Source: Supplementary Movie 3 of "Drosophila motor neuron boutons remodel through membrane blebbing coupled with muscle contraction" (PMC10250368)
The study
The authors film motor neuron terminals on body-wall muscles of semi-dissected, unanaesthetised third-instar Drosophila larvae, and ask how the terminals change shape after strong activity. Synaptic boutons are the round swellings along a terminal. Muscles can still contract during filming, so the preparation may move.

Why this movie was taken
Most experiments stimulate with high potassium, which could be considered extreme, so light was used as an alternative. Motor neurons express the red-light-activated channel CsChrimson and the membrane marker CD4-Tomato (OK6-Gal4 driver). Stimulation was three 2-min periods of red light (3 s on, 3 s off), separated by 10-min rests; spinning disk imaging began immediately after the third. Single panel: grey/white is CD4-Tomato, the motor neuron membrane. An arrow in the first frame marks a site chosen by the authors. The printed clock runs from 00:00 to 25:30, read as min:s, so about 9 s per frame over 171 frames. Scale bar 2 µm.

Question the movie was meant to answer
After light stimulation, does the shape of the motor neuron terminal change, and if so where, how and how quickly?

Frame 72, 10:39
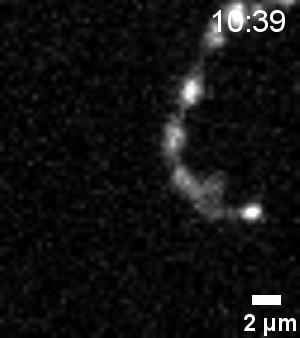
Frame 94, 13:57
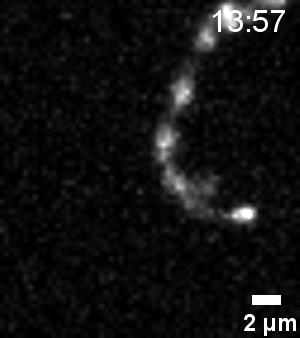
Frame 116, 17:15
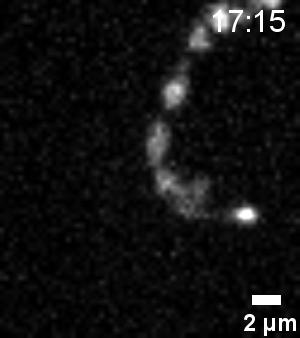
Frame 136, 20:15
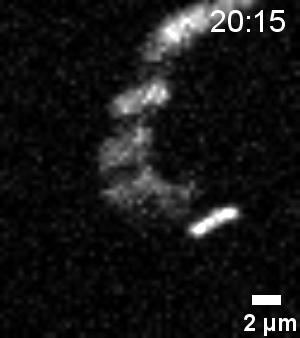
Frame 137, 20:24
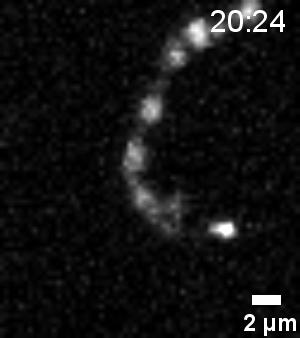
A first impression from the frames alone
The new bouton stays put while its parent terminal drifts slowly away, yet follows the muscle in fast twitches and later also follows slow drift. Seen: from roughly 12 to 19.7 min the new bouton is almost stationary in the field while the older boutons drift about 1 µm away, so the neck lengthens. At 20:15, 21:45 and 22:12 the bouton makes nearly the same 1.3 to 4 µm trips as the chain and its spacing recovers within 9 s. In the last 2.4 min it follows about 0.5 of 0.6 to 0.7 µm of slow drift. Inference: one reading is rate-dependent coupling, with slow slip over the muscle or in surrounding matrix but solid-like coupling when fast. Another is that a slack neck was drawn out until taut at about 18 to 19 min. In both, neck length would be set partly by passive mechanics after the bouton has formed, and not by growth. The notes treat these phases separately and do not join them.

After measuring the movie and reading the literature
New bouton's neck lengthens, then holds fixed
In one film, a nerve swelling formed after light stimulation moved about 1 µm further from its parent branch as its connecting neck thinned, then kept a nearly fixed distance; whether the neck grew outward or was pulled out cannot be told.

The cause cannot be settled here: there is no muscle marker, depth is collapsed by projection, and everything below comes from one bouton.

The first reader saw a new bouton stay put while older boutons drifted away, yet move with them in twitches. Tracking confirms the core. From 12 to 17.85 min the chain drifts 0.17 µm/min along the neck, the bouton hardly moves, and the gap grows by 0.92 µm (second tracker). The bouton follows fast clean-frame moves within 0.25 µm in 11 of 12 cases; in the twelfth it overshoots by 0.39 µm. The largest trips lie in smeared frames and were not used.

Rate-dependent coupling is not supported. The bouton followed slow drift of similar speed at 7.4-12 min (ratio 0.74) and after 20.4 min (0.97), but not at 15-18 min. The change goes with time, not speed. A slack neck drawn taut fits poorly: the neck was about as straight in-plane at 8-10 min as at the end. Uniform local muscle strain fails because the side branch barely moved relative to the chain.

In the chain's frame both bouton edges move outward until about 18 min, then hold, while the neck thins. During 12-17.85 min the bouton follows the chain across the neck (gain 0.96, interval 0.79-1.12) but not along it (0.07, -0.17 to 0.35). So it is not fixed in the field. I favour axial extension that happens to offset drift, at about 55%.

Several measurements weaken this. Whole-preparation drift would also produce the sideways following, over travel of only 0.1-0.4 µm, and following was poorer over 12-20 min. Neck signal stays roughly constant, as passive drawing-out would give. Separation does not speed up with drift, as towing predicts, but ten windows give little power. A hinge fit puts the plateau nearer 20 min, and separation may creep at the end.

Among four other movies opened, none repeats the behaviour and only Movie 4 has enough drift to test it: both tracked stalked boutons follow about 10.6 µm of drift with residuals up to 0.63 µm. Those are older boutons.

The source's Supplementary Fig. 3a shows a matching bouton further out on a thin neck, and Supplementary Fig. 2 counts elongation as a route of formation. Neither plots separation. What remains new is a small single-bouton measurement of known outgrowth.

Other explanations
(a) Rate-dependent slip, about 7%. For: x flat for minutes, fast moves followed in 11 of 12. Against: slow drift of similar speed followed at 7.4-12 and after 17.85 min.
(b) Slack neck drawn taut, about 8%. For: plateau near 18 min. Against: averaged neck within about 2 px of straight at 8-10 min and no straighter at 20.4-25.5 min. Slack in z not excluded.
(c) Bouton held by muscle or matrix while the chain moves off and the neck is stretched, about 18%. For: near-constant neck signal as it thins; x flat at 15-18 min; y-following does not exclude it if the whole preparation drifts. Against: no separation-drift correlation (low power).
(d) Local muscle strain, about 4%. Uniform strain: the side branch 2.9 µm across shifts 0.05 µm or less relative to the mid bouton while N shifts about 1 µm. A sharp strain boundary beyond it is untested.
(e) Tilt or z motion in the maximum projection, about 6%; Methods state projections; untestable here.
(f) Tracker bias, below 2%: subregions and a second tracker agree.

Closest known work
Nearest: PMC10250368 (the source; passages and figures opened). Same: this bouton, outward elongation, gradual extension, longer neck at 13:30 in Supplementary Fig. 3a. Left as new: only the measured separation relative to the chain, its near-plateau at about 18 min, and axis-dependent following, in 1 bouton. PMC6709223 (passages opened): continuous imaging in dissected larvae shows filopodium-first and budding bouton growth; no separation/drift measurement in the passages read. PMC2724735 (passages opened): stalked ghost boutons, some detaching and cleared over hours; differs in timescale. PMC6040883 (abstract only): matrix/integrin at the NMJ, a possible anchor. Searches on stretch, tethers and tension gave no matching result.

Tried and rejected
A single-ramp hinge fit put plateau onset at 19.95 min with rms 0.11 µm, later than the 18 min I read from window means; the ramp is not linear, so onset is uncertain between about 18 and 20 min. My earlier statement that N follows C in y in every slow phase was too broad and is withdrawn. My earlier use of y-following against any hold was too strong: whole-preparation drift gives it too. Smeared-frame chain positions were rejected. Window ratios of 1.25 min are noisy (-1.09 to 1.42). Neck signal includes halo and bleaching. Movie 4's affine fit uses four landmarks.

